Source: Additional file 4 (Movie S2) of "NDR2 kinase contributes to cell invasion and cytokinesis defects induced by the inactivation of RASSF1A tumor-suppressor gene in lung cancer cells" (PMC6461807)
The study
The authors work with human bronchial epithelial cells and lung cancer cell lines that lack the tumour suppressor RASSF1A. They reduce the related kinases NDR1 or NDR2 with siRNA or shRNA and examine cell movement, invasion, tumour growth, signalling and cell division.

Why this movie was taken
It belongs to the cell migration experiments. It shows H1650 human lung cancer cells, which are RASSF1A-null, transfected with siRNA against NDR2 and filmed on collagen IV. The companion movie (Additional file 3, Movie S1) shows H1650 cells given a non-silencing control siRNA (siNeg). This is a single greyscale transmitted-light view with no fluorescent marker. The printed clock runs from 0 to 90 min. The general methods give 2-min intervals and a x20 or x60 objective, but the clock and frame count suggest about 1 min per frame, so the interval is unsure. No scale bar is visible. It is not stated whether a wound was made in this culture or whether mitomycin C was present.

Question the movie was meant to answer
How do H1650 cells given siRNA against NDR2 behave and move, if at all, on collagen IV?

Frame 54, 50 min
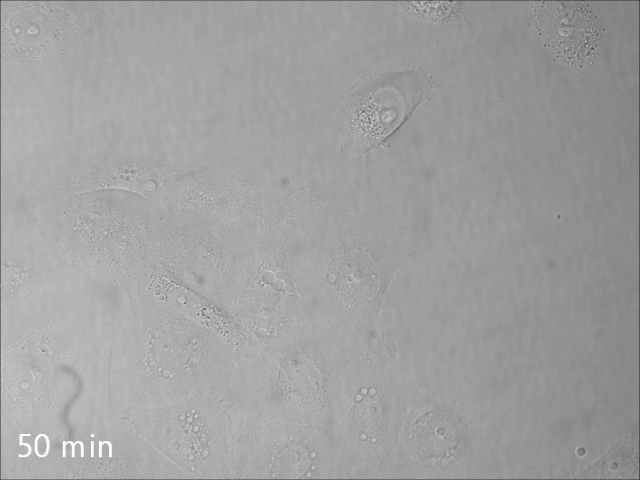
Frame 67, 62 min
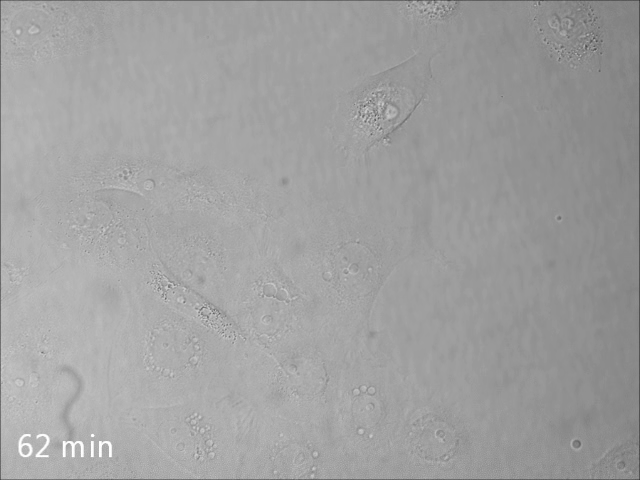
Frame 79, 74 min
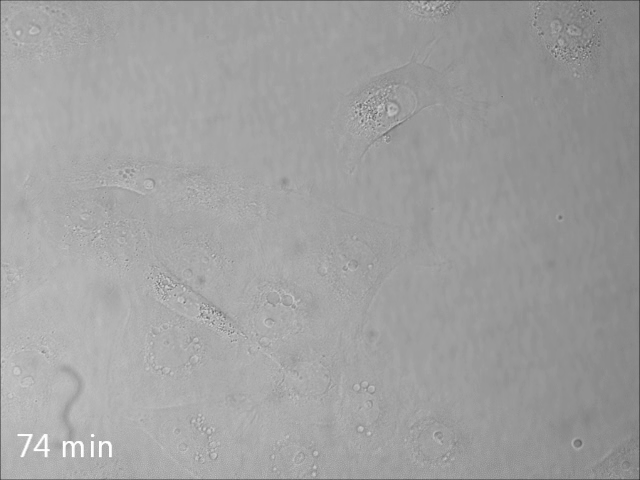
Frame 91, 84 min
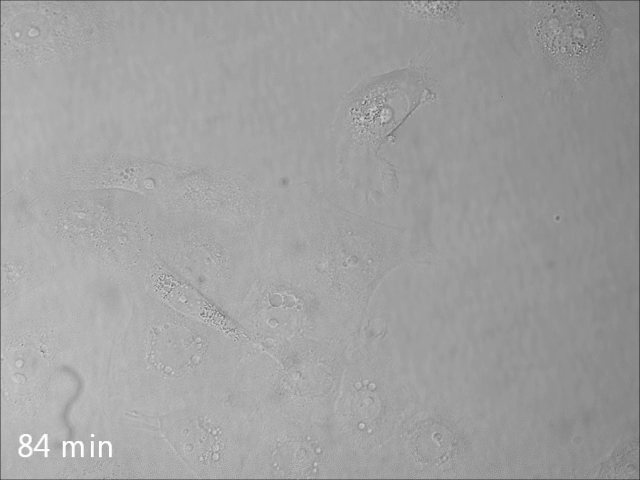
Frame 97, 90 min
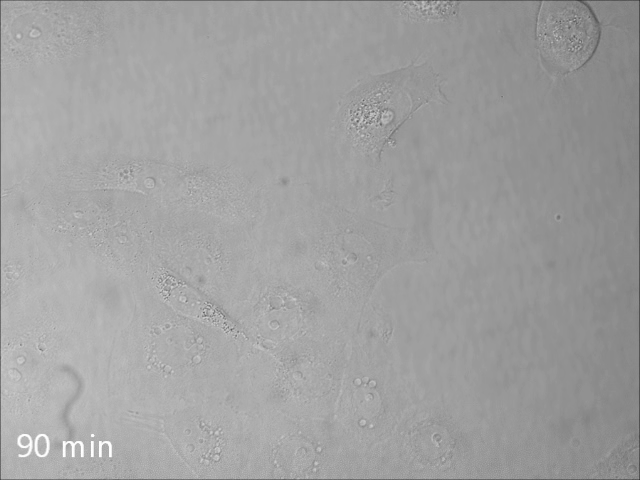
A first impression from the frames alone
A widely spread cell rounds within a few minutes as its nucleoli vanish. Seen: the cell stays flat with distinct nucleoli to about 84 min. By 88 min it has a sharp arc-shaped outline, and by 90 min it is a compact, thick, steep-edged body with granules over the nuclear area. Known: mitotic entry combines adhesion disassembly, rounding and nucleolar breakdown, and it usually leaves retraction fibres. Inference: early mitosis is likeliest, but contractile collapse or early death would also thicken the body and hide the nucleoli. It matters because the study also concerns division, and the movie stops just as this begins.

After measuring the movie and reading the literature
A cell rounds up as the film ends
In the last eight minutes of the film one flat lung cancer cell given siRNA against NDR2 draws in to a thick, rounded shape while its nucleoli become hard to see, which looks most like the ordinary start of cell division, although the film stops before this can be proved.

When most animal cells divide they loosen their grip on the substrate, become round, take apart their nucleoli and open the nuclear envelope. Does the cell at the upper right edge of this siNDR2 movie do this? The tests that would decide cannot be run: there is no DNA or death marker and no later frame. Everything below rests on one cell.

The rounding is real. The 97 frames contain 46 separate images 2 min apart, so the event spans five images, 82 to 90 min; fixed debris does not move and other regions keep their contrast. The edge darkens from about -4 to -6 grey levels to -9.7 at 88 min and -16.0 at 90 min. One neighbour shows no trend, and a plainly rounded control cell reads -22.

The nuclear changes are less secure. Granules in the nuclear area rise from 0.29-0.38 to 0.46-0.52 at 84-88 min, but read 0.38 again at 90 min. The left nucleolus fades at 84-88 min and the right at 90 min, while a neighbour's is unchanged. Against this, the left was nearly as faint at 64-68 min while visible, the right matched its template no better at frame 73, and the left value recovers at 90 min. A whole-nucleus measure did not fall. Area did not shrink, though the mask missed the thin margin. By eye, the nucleus is mottled at 78-82 min and fine fibres remain outside the edge.

Mitotic entry fits best, at about 75%. Mitotic HBEC-3 cells of the same paper show a smooth rim and fibres, but they also show a chromosome plate, which this cell does not. HeLa rounding takes about 14 min and starts before envelope breakdown; visible nucleolar change belongs to late prophase and prometaphase.

Reversible rounding (about 12%) is known in RhoB-depleted cells, though the paper's model predicts more active RhoB after NDR2 loss. Death (about 10%) matters because DNA fragmentation was about 280% of control in this cell line and treatment, but no blebs or fragments appear.

None of five other movies opened shows a flat cell rounding; only one is the H1650 control, and four start after rounding. The paper uses this movie for migration and does not describe the cell in what I read; Figs S2, 5 and 6 do not show it.

This is an ordinary, well-described kind of event in one cell. It says nothing about NDR2's role. Interest is low.

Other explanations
1. Reversible contractile rounding, about 12%. For: RhoB-depleted cells round up while migrating, then extend protrusions again; a siNeg H1650 cell passes from rounded to spread; granules sliding over a thickening nucleus could hide nucleoli. Against: the source's model has NDR2 inactivating GEF-H1 and RhoB, so NDR2 loss should raise RhoB activity (inference). Not testable: no later frames.
2. Early cell death, about 10%. For: siNDR2 H1650 showed about 280% DNA fragmentation against siNeg (Fig S2C), an exception stated in the text. Against: no blebs, shrivelling or fragments in the images available. Not testable: no caspase dye.
3. NDR2-specific change in mitotic entry, about 2%. 0 control entries filmed.
4. Focus, drift or compression artefact, about 1%. Against: checks.

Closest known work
Nearest: PMC3763371 (opened): HeLa rounding at mitotic entry imaged every 2 min with DNA and tubulin markers, 13.6 min, about 6 min before envelope breakdown. Same kind of event; differs in cell line, no NDR2 knockdown. Left as new: nothing beyond one unmarked example in an siNDR2 H1650 culture.
PMC8823707 (opened): chicken DT40 prophase; early loss of envelope barrier, visible nucleolar change in late prophase/prometaphase.
PMC6122981 (opened): CDK1 and adhesion loss before mitotic rounding.
PMC3376739 (opened): RhoB-depleted cells round up reversibly; no nucleolar loss in the passages read.
PMC9106588 (abstract only): kindlin degradation and rounding at mitotic entry.
PMC4460818 (abstract only): NDR1 and spindle orientation.
PMC6461807 (source, opened): does not describe this cell in passages read.

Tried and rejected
Texture mask for area: missed the lamella; shows no shrinkage. Whole-nucleus p95 for nucleoli: did not fall. Single-nucleolus tracking: supports fading, but with low or inconsistent values earlier too. Drift or focus as cause: rejected. About 1 min per frame: replaced by 46 images at 2 min. Searches for an NDR2 effect on mitotic entry or rounding found none.

